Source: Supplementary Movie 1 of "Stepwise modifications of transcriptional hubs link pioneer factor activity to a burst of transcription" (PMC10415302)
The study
The authors film fluorescently tagged proteins in living early Drosophila embryos, where nuclei divide rapidly and in near synchrony, to study what happens in nuclei before and during transcription.

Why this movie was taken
It follows two proteins in the same nuclei during nuclear cycle 11, with no drug or knockdown described. sfGFP-dBrd4 marks dBrd4, a BET-family coactivator that binds acetylated chromatin; mCherry-Rpb1 marks a subunit of RNA polymerase II. Three panels show the same field: green at top left (from the tags, dBrd4), magenta at top right (Rpb1) and the merge at bottom left, where overlap looks white; the bottom right is empty. The panels are not labelled by name. Spinning disk confocal, probably shown as maximal projections. The printed clock runs from 00:00 to 05:10 (min:s), about 10 s per frame; what event 00:00 corresponds to is not stated. Scale bar 10 µm.

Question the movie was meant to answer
How are dBrd4 and RNA polymerase II each distributed within nuclei over time, and how do the two distributions relate in space and time?

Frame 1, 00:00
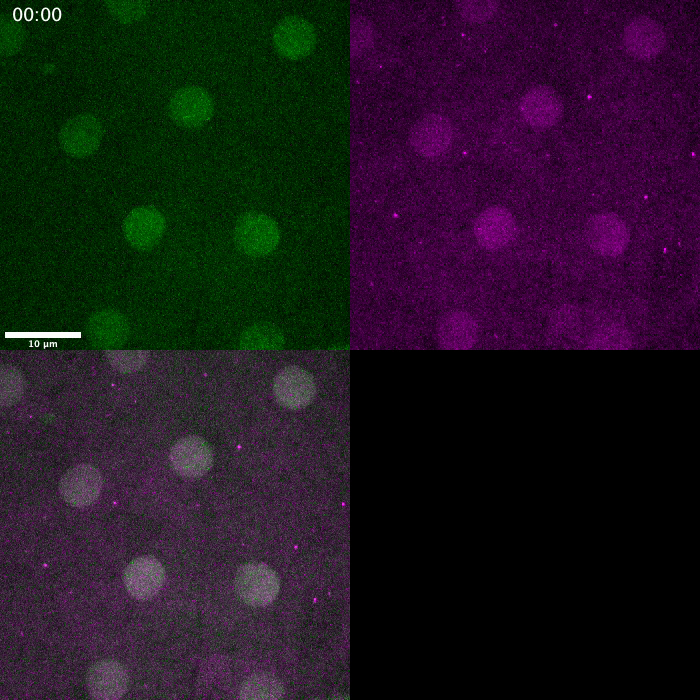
The early Drosophila embryo is a syncytium: its nuclei share one cytoplasm, divide every ten minutes or so in these cycles, and draw on maternally supplied proteins. Each interphase is therefore a brief window in which nuclei must import factors, replicate DNA and, at the few genes active this early, begin transcription. dBrd4 reads acetylated histones through its bromodomains and, in other work, promotes the recruitment and release of RNA polymerase II, whose largest subunit is Rpb1. In other studies of these embryos, polymerase gathers in clusters at active loci, notably the histone genes (PMC9667882). Filming both proteins together tests whether dBrd4 concentrates at sites before, with or after polymerase.

At this moment the nuclei are round, about 5.6 µm across, and hold both proteins above cytoplasmic level, so they have intact, import-competent envelopes. Neither protein forms a distinct focus; both are nearly even through the nucleoplasm, so their overlap here shows shared nuclear import rather than shared binding sites. Rpb1 stands out less from the cytoplasm than dBrd4, consistent with a large maternal reserve still outside. The sharp Rpb1-channel specks lie between nuclei and lack dBrd4, so they are probably cytoplasmic aggregates or autofluorescent granules, not transcription sites. One frame cannot tell whether clusters have yet to form or have already dispersed before mitosis.

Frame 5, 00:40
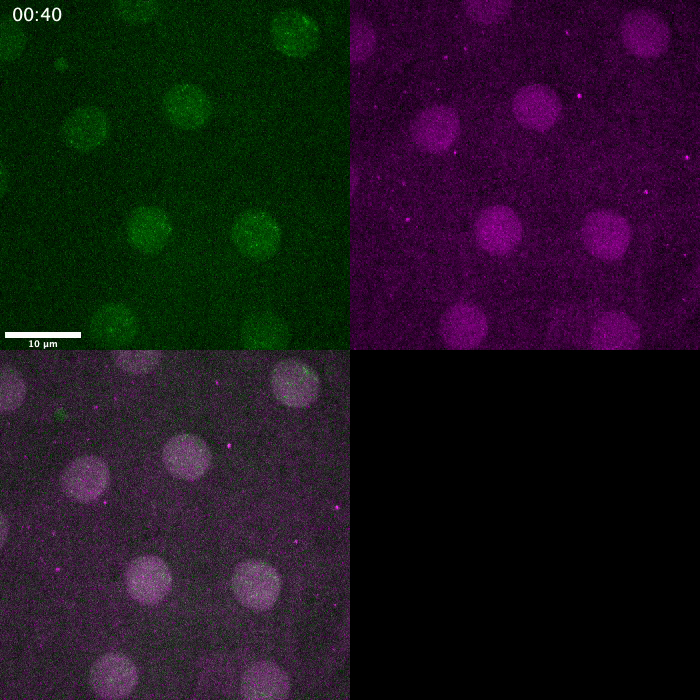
The nuclei are in early interphase, swelling and loading polymerase while dBrd4 begins to gather on chromatin. Over 40 s their diameter grows from about 5.6 to 6.3 µm, roughly 40% more volume if they are spherical, and Rpb1 still rises against the cytoplasm, so import is outpacing dilution. This growth makes the pre-mitotic alternative in my first note unlikely.

dBrd4 behaves differently: its nearly even signal turns grainy, with small foci emerging by 00:30 to 00:40, clearest in the nucleus at the upper right edge of the field. The dimmer signal between foci could reflect dilution by swelling, recruitment into foci, or some bleaching. The foci probably mark newly acetylated chromatin bound through the bromodomains, though acetylation is not imaged.

Rpb1 remains smooth where dBrd4 is punctate, so in these nuclei dBrd4 clustering becomes visible first. Small polymerase assemblies could still be hidden by the bright, unbound nuclear pool.

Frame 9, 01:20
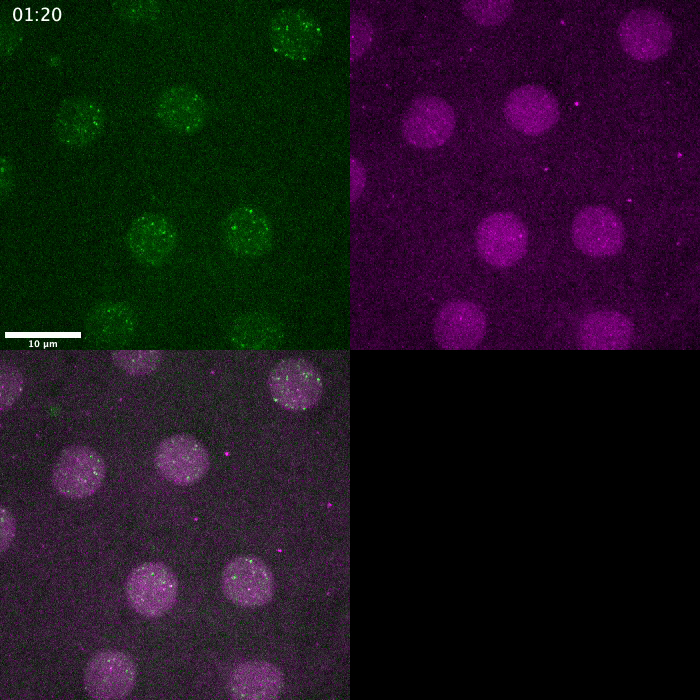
DBrd4 is now concentrating into discrete hubs in every nucleus, and Rpb1 is only starting to show local accumulation. The earlier graininess sharpens steadily into a dozen or so bright foci per nucleus, most clearly after 01:00, while dBrd4 between them dims. Because the foci brighten as the background falls, dilution or bleaching alone cannot explain the change. Estimated from size and brightness, the dBrd4 content of a nucleus rises only a little over this interval, so the hubs are probably filled mainly from the free pool already inside, drawn to a limited set of acetylated sites. The upper-right nucleus leads until about 01:00, but its neighbours form similar numbers of foci by 01:20, so its head start was only about 20 s, as expected from near rather than perfect synchrony.

The nuclei swell further, to about 6.8 µm, yet their Rpb1 concentration still rises, so polymerase import continues. Faint Rpb1 spots appear from about 01:10. One in the lower central nucleus coincides with a dBrd4 focus at 01:20, but most dBrd4 foci have no visible Rpb1 partner. This strengthens the order dBrd4 first, polymerase later, but the Rpb1 spots are still close to noise and must persist to count as clusters.

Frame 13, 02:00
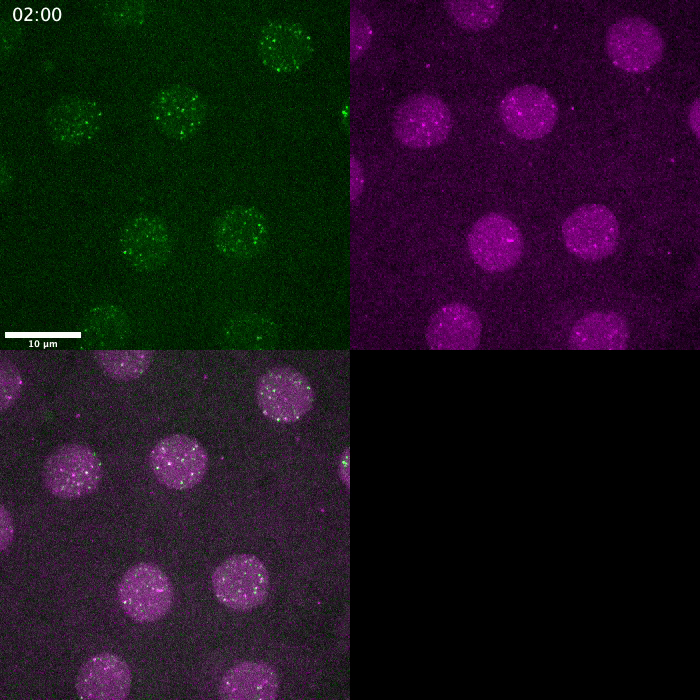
RNA polymerase II is now assembling into persistent clusters, about 40 to 60 s after dBrd4 foci became visible. Rpb1 spots strengthen from about 01:40, and by 02:00 each well-framed nucleus holds roughly eight to eleven that stand clear of the nucleoplasmic pool. The right-hand spot in the lower central nucleus recurs through the interval and becomes a bright, elongated cluster, so the faint spots in my last note were probably real beginnings.

Many Rpb1 clusters coincide with or touch dBrd4 foci, most clearly in the upper central nucleus. Overlap is real but partial: in the two central nuclei about a third of dBrd4 foci carry Rpb1, against about a tenth expected by chance, while the elongated cluster in the lower central nucleus carries little dBrd4. Polymerase is probably recruited to only a subset of dBrd4-marked sites so far. In other work on this cycle, small scattered clusters form first, around 2 min after mitotic exit, and the larger histone-locus clusters become apparent later (PMC9667882), so most of these are probably at non-histone genes, though no locus is labelled. The upper-right nucleus, early in dBrd4 clustering, has no comparable lead in Rpb1, so dBrd4 accumulation alone may not set polymerase timing.

Nuclei reach about 7.4 µm, so import continues. Clustering does not itself show transcription.

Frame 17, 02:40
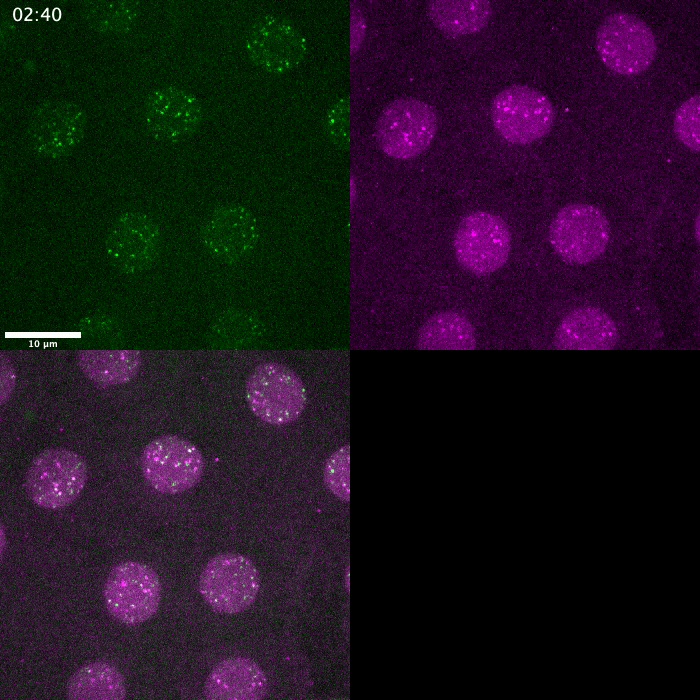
Polymerase clustering has moved from initiation to growth: nuclei are adding Rpb1 clusters and enlarging existing ones, while dBrd4 foci stay about as numerous and hardly brighter. The upper central nucleus shows this best, adding to its first eight or so clusters until a bright band of about ten stands out by 02:40, with the steepest gain in brightness after 02:20. dBrd4 accumulation therefore levels off as polymerase loading continues, as expected if dBrd4 helps prepare sites that polymerase then occupies, though order alone does not prove cause.

In the two central nuclei half or more of the dBrd4 foci now carry Rpb1, up from about a third at 02:00 and well above chance, so polymerase is filling sites that dBrd4 already marked. Other Rpb1 clusters lie right beside dBrd4, and the large ones in the lower central nucleus carry little. Adjacency may mean distinct neighbouring domains, but chromatin moving between exposures, or projection, could shift the apparent overlap.

The upper-right nucleus holds as many small Rpb1 clusters as its neighbours, so its early dBrd4 focus formation brought neither a clear lead nor a lasting delay in polymerase. The lower-right nucleus has small clusters in similar number but no large one yet. Nuclei reach about 7.8 µm, still in interphase.

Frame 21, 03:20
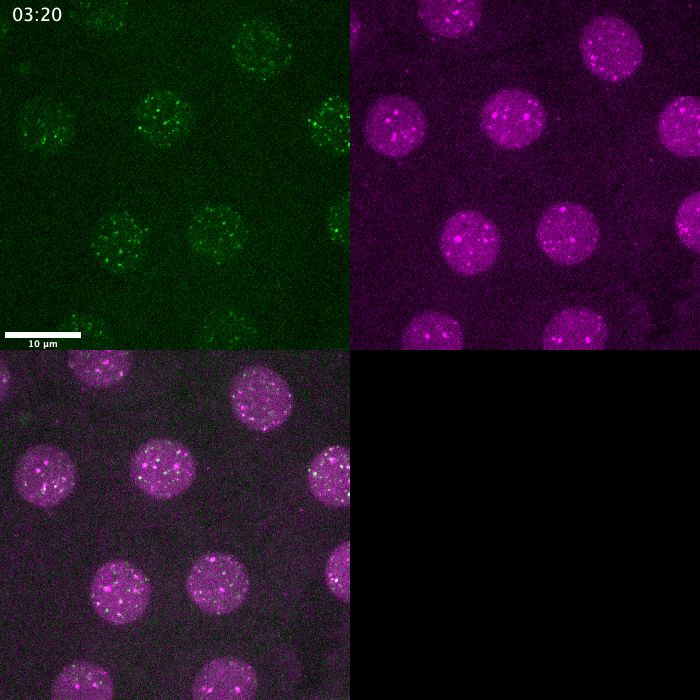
Polymerase is now sorting into two classes: a few large clusters that keep growing and many smaller ones that have just begun to thin out. Small-cluster signal peaks near 02:50 and has fallen by less than a fifth, while the large clusters roughly double in area over the interval. In the upper central nucleus the band of about ten gives way to two dominant clusters plus several weaker ones by about 03:10. The left nucleus and both lower-edge nuclei also show two prominent clusters. The lower-right nucleus has gained two clear ones since about 02:50, so it was late only in forming the large class.

A pair per nucleus fits two unpaired homologous loci. In other work, one or two large clusters per nucleus that appear around the small-cluster peak mark histone locus bodies (PMC9667882), so these are probably the histone genes. Their dBrd4 is modest for so much polymerase: it lies above the surrounding nucleoplasm but is no stronger than at the small clusters. Polymerase therefore probably builds up here with help from locus-specific factors. The smaller clusters may be releasing polymerase into elongation or simply dispersing; transcription is not imaged.

dBrd4 foci dim in the upper-right nucleus, the first to form them, but stay bright in its right-edge neighbour. This may be early hub loss, though a focus shift is possible. Nuclei reach about 8.1 µm, with no sign of mitosis.

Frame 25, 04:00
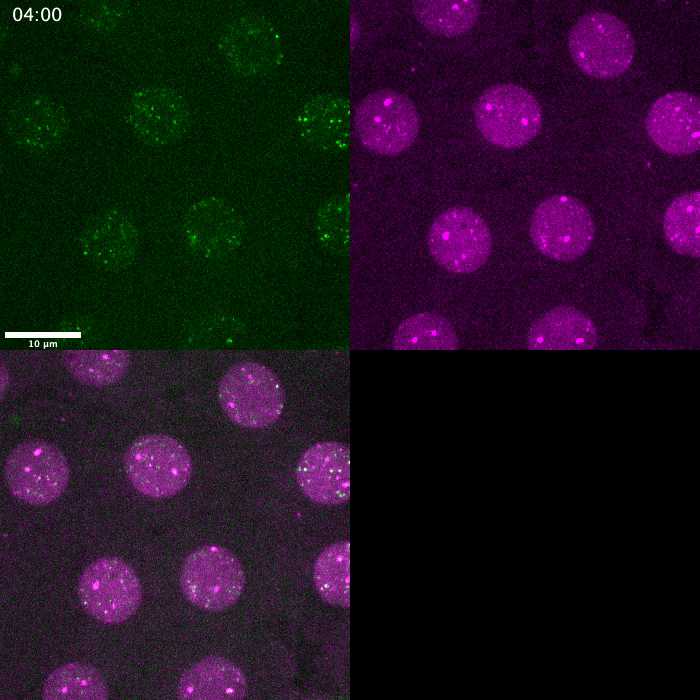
Nuclei are now losing small polymerase clusters while the large ones persist and grow, so the two classes are separating in stability as well as size. The loss is still partial: across five well-framed nuclei about 50 small clusters remain, and their summed signal is down by about a third from its peak near 02:50. In the upper central nucleus, small Rpb1 clusters dim between 03:50 and 04:00 until two large ones dominate. The upper-right nucleus, first to form dBrd4 foci, is also among the first to lose small clusters. It and the lower-right nucleus show two strong clusters. The lower central nucleus shows only one dominant cluster, so a pair is not universal; homologous loci may be paired there or overlap in projection.

dBrd4 foci are also weakening in most nuclei, in the upper central one mainly after 03:40, once its Rpb1 band had already thinned. The large Rpb1 clusters run against this trend: most now carry a visible dBrd4 focus, stronger than at 03:20. dBrd4 is therefore probably leaving the small hubs while building up at the persistent loci.

The right-edge nucleus has about twice its neighbours' dBrd4 focal signal but hardly more small Rpb1 clusters than the lower central nucleus, so hub strength does not simply set polymerase occupancy. Its diffuse dBrd4 is no brighter than in the upper central nucleus, which argues against uneven bleaching, though not against focus.

Nuclei reach about 8.5 µm and retain Rpb1, so their envelopes remain intact and hub weakening precedes any visible mitosis.

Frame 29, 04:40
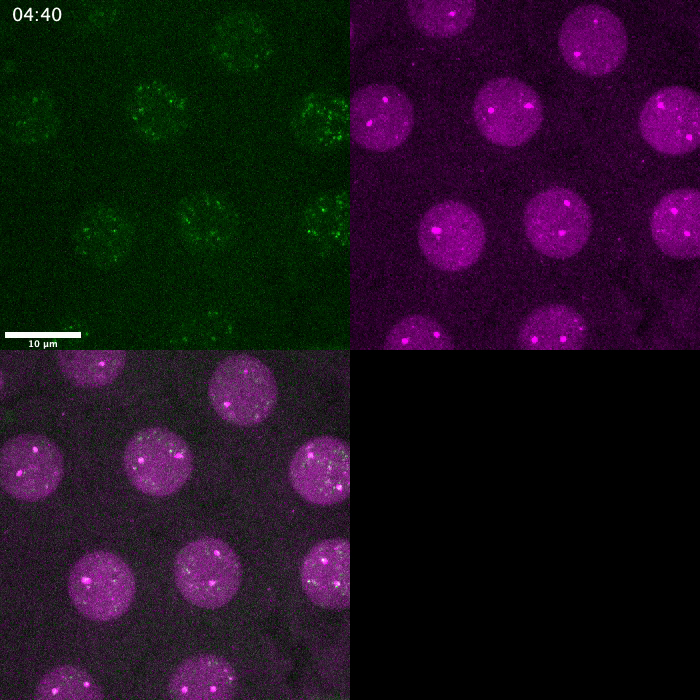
Polymerase loss from the small clusters is now rapid and nearly complete, leaving one or two large Rpb1 clusters in most nuclei; small-cluster signal falls by more than half in these 40 s. The lower central nucleus thins its scattered small clusters by about 04:30 and keeps one elongated cluster. The right-edge nucleus still carries many small clusters at 04:10 to 04:20, then thins to two dominant ones with a few weak remnants by 04:40. It therefore lagged slightly rather than escaped, which makes a focus artefact less likely.

Most dBrd4 foci fade further, and the upper-right and left nuclei now show mostly weak, hazy signal. The dBrd4 between foci does not brighten in return, while the estimated content per nucleus stays level, so a fixed supply is being spread through a growing nucleus as hubs weaken. The large Rpb1 clusters are the exception, as their dBrd4 keeps rising and now matches an ordinary hub. In other work in the next cycle, dominant dBrd4 clusters likewise appear at histone locus bodies late in S phase (PMC12754778). The right-edge nucleus retains many dBrd4 foci after most of its small Rpb1 clusters have gone, so polymerase can leave before a hub fully disappears.

Nuclei reach about 8.9 µm with sharp borders, but Rpb1 no longer keeps pace with swelling: its concentration peaked near 04:10 and its estimated content stops rising after 04:30. Import is therefore levelling off, though mitotic entry is not yet visible.

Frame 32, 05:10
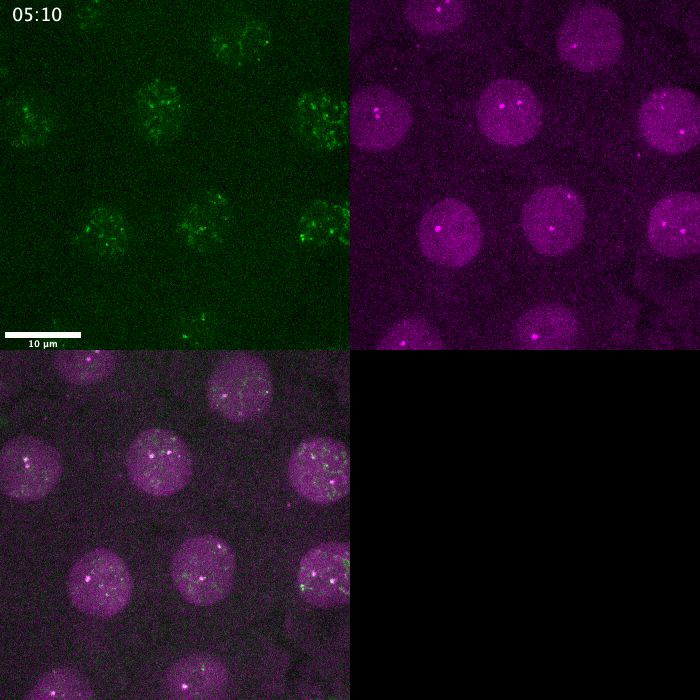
The nuclei are probably entering prophase: chromatin appears to be condensing, nuclear polymerase is leaking or being exported, and the last polymerase clusters are being unloaded. The large Rpb1 clusters shrink in nearly every nucleus, losing about half their area after 05:00 alone, and nuclear Rpb1 content falls by roughly a third from 04:40. Growth also stops, with nuclei narrowing slightly from about 8.9 to 8.7 µm; the lower-right one also becomes a little elongated. Import has therefore probably given way to loss, although the envelopes still hold Rpb1 above cytoplasmic level. Bleaching could add to the dimming, but nuclear polymerase was still accumulating until just before this interval, so it is unlikely to explain so abrupt a turn.

dBrd4 regains contrast by 05:10, in clumps and short strands, clearest in the upper central and upper-right nuclei. Its territory shrinks from about 8.1 to 7.3 µm, well inside the Rpb1 outline, as expected if it stays on chromatin that is compacting away from the envelope. In other work dBrd4 clusters persist on mitotic chromosomes in this embryo (PMC12754778). In the upper central and left nuclei the paired Rpb1 clusters also draw closer together, whereas the lower-right pair moves apart, as chromatin rearrangement would produce.

At the large clusters dBrd4 strengthens while Rpb1 shrinks, so their growing overlap is not polymerase signal leaking into the dBrd4 channel. Polymerase thus arrives after dBrd4 and leaves while dBrd4 remains. The movie ends before chromosomes separate.

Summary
In this syncytial embryo, each brief interphase requires nuclei to import maternal proteins, set up active chromatin and load polymerase before mitosis. At 00:00 both proteins are nearly even in small, round nuclei. dBrd4 gathers into small foci by 00:30 to 00:40 and sharp hubs by 01:20, probably on acetylated chromatin. Rpb1 spots first appear near 01:10, become persistent clusters by 02:00 and peak near 02:50. The small clusters then disperse, slowly until about 04:00 and rapidly by 04:40, leaving one or two large ones per nucleus, probably at the histone genes as in other work (PMC9667882). Whether dispersal reflects productive elongation or simple release cannot be told here, because RNA is not imaged. Nuclei meanwhile swell from about 5.6 to 8.9 µm, roughly fourfold in volume if spherical. Rpb1 concentration doubles despite this, so import is sustained until about 04:30, whereas dBrd4 concentration falls about threefold and its nuclear content barely rises. By 05:10 growth has stopped, about a third of nuclear Rpb1 is gone and dBrd4 lies in clumps and strands, probably on chromatin condensing for prophase.

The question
The movie answers the question clearly for distribution and order, and partly for their relationship. dBrd4 goes from even to many hubs (00:00, 01:20), whose foci weaken in most nuclei by 04:00, and regains contrast as clumps and strands at 05:10. Rpb1 stays largely diffuse at 01:20, forms many clusters by 02:40, and resolves into one or two large ones by 04:40 to 05:10. dBrd4 foci therefore precede visible polymerase clusters by roughly 40 to 60 s. Overlap is partial but above chance: in the two central nuclei about a third of dBrd4 foci carry Rpb1 at 02:00 and half or more at 02:40, against a tenth to a fifth expected by chance. Projection and chromatin movement limit that comparison, and without perturbation the movie cannot show that dBrd4 recruits polymerase.

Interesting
First, the large Rpb1 clusters gain dBrd4 late. The dBrd4 at them roughly doubles from 03:20 to 05:10 while other hubs fade, and it is still strengthening as Rpb1 there shrinks. Bleed-through cannot explain this, since bright cytoplasmic Rpb1-channel specks show no dBrd4 and the two signals diverge at the end. Confidence in the rise is fairly high, and other work in the next cycle also finds dominant dBrd4 clusters at histone locus bodies late in S phase (PMC12754778). Whether dBrd4 joins through transcription or compaction is open; imaging a histone-locus marker while blocking transcription would test it.

Second, small and large clusters differ in lifetime, suggesting separate mechanisms of polymerase retention. I am confident of the difference, but not its cause. Inhibiting BET bromodomains or elongation while imaging MS2-tagged RNA would test it.

Third, neighbouring nuclei differ in timing: the upper-right nucleus forms dBrd4 foci first without a matching Rpb1 lead, yet is among the first to lose small clusters, and the right-edge nucleus keeps strong dBrd4 foci longer with only slightly later Rpb1 loss. Local cell-cycle or import differences could explain this. Confidence is moderate; tracking whole nuclei in 3D with a replication or Cdk1 sensor would test it.

